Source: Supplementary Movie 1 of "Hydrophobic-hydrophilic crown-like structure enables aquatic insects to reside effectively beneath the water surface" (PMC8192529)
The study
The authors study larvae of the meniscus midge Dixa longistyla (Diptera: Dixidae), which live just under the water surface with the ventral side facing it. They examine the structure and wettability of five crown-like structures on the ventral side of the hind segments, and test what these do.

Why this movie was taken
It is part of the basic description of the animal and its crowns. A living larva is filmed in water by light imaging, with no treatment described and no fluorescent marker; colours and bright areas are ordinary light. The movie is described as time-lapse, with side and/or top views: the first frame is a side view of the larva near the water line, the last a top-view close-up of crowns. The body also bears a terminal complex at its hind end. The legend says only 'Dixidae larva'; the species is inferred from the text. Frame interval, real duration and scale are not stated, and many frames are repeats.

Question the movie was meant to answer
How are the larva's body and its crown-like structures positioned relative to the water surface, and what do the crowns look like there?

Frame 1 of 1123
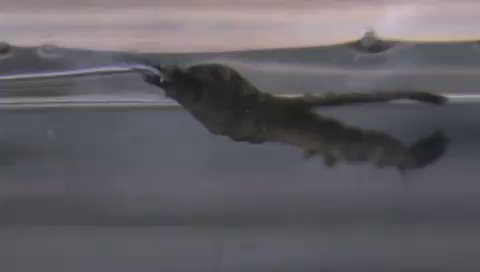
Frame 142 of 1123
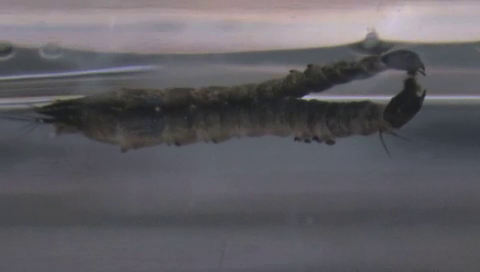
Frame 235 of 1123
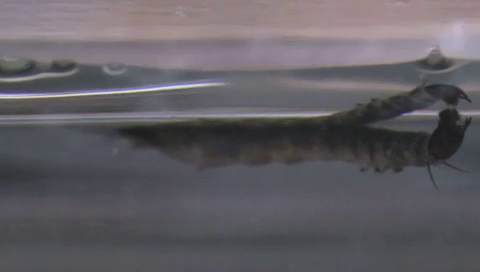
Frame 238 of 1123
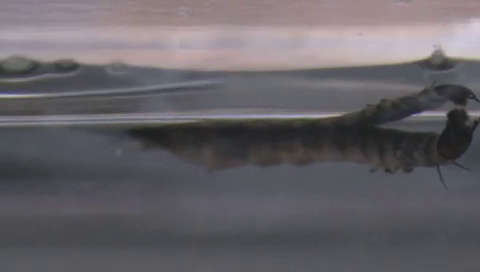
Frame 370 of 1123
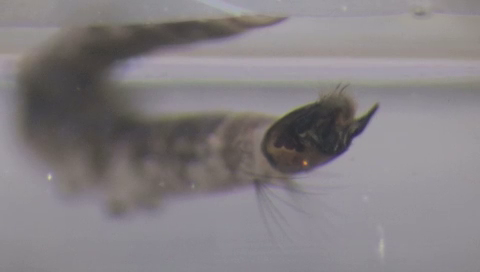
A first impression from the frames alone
The crown-bearing, film-facing side is probably dorsal, not ventral. Seen: dark-tipped paired prolegs hang away from the film throughout the side views, while five crowns face up in top view. Established: prolegs of fly larvae are ventral, and Dixa larvae are commonly described with dorsal rosettes (coronae) on the abdomen. Inference: the larva floats back-up on dorsal crowns, which conflicts with the background's ventral-up description. This matters for deciding which cuticle evolved the wetting pattern and how the mouth reaches the film.

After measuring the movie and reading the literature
Surface-gripping crowns are probably on larva's back
In the one filmed midge larva where both can be seen together, the crowns that grip the water surface lie opposite the stubby legs, so the paper's "ventral" crowns are probably on its back, although no nerve cord or heart was seen to prove it.

A Dixa larva lives pressed against the underside of the water surface, held by five crowns that the paper places on its belly. The films make it likely that they are on its back, but the proof is incomplete: no nerve cord or heart was seen, my search for a heartbeat was uninformative, and only one larva shows both key structures together.

In both movies with a resting side view of the front body (Movies 1 and 5), paired, dark-tipped lobes behind the thorax hang down into the water while the opposite edge of the hind body meets the film. The reflection is separate, with lobes pointing up. A contour trace finds one lobe in 12 of 12 early frames and the second in 5 of 12, but it also picks up setae and open-water noise, so the enlarged pictures carry the identification. Movie 1's top view shows crowns facing the surface, but is a separate shot.

Movie 5 joins the two: 1 of 6 movies examined, one larva. Crown rims line its upper edge, three dark bars cross the opposite pale face, and paired lobes mark the front part. The front is bent and partly turned, so some twist cannot be fully excluded; the bars argue against it. No movie opened shows lobes and crowns on one face. In one frame of Movie 7, a thick tracheal trunk lies about a quarter of body depth from the crown side. This is weaker: a second line lies at mid-depth, and in several columns the strongest signal was near the opposite face.

Prolegs are ventral in fly larvae (established knowledge), so dorsal crowns follow by inference, at about 0.9. The mouth faces the film while the lobes point down (frame 257), implying a turned head; the turn is not filmed, and the reason for the paper's label is unknown.

The paper writes 'ventral' in the text and Figs 1, 6 and 7, and the review pages read do not question it. Figs 2, 4, 5 and 8 and four movies remain unopened.

The biology is ordinary: dorsal coronae are, from general knowledge, a standard character of Dixa, though I opened no key that says so. The nearest paper opened describes only the reversed-U posture. What may be new is just the correction of this label, for the animals filmed here. The wetting, pull-off and steering results are not affected.

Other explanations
(1) Crowns truly ventral and lobes dorsal: about 0.03; needs dorsal prolegs. Evidence for: the paper's wording only. (2) Trunk twisted between front and hind body, so that lobes and crowns are both ventral: about 0.05. For: the front part of the Movie 5 larva is bent and partly turned, and n is one larva. Against: the hind body has its own dark bars on the face opposite the crowns, and the resting side view of Movie 1 shows no twist. The bars being ventral creeping structures is inference. (3) 'Ventral' used loosely, or taken from the head, whose mouth faces the film: compatible with the best explanation; untested. (4) Downward lobes are reflections: rejected, the reflection is separately visible.

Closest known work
Nearest opened: PMC6684581, same genus; larvae rest at the surface in a reversed U and filter feed. The passages returned do not say which face bears the crowns. PMC8192529, the source (opened): same animal and crowns, opposite label. PMC10903341 (opened): no mention of Dixidae. PMC4200446 and PMC6387087: seen in search only, not opened. The closest statement, dorsal coronae and ventral prolegs of Dixa in taxonomic keys, is from general knowledge; I could not open such a key, so this is a lead rather than a test. Left as possibly new: only the correction of this paper's axis label; no open paper making it was found in 8 searches.

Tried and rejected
Heartbeat under the crown windows in three steadier stretches (641-705, 853-899, 1047-1109): variation followed glinting hair edges and focus, no pulsing midline; no positive control, frame interval unknown, so uninformative and not counted for or against. Contour trace after about frame 181: failed with camera motion; second lobe missed in 7 of 12 frames even before that. Automatic tracheal line-finding in Movie 7: at x 94-130 and x 154 the strongest line was at y 156-160, near the face opposite the crowns, where branches and the body edge lie; signal was too weak from x 172 to 196; so the method alone does not pick out the main trunk, and its identity rests on the enlarged picture. No exact duplicates among decoded frames.

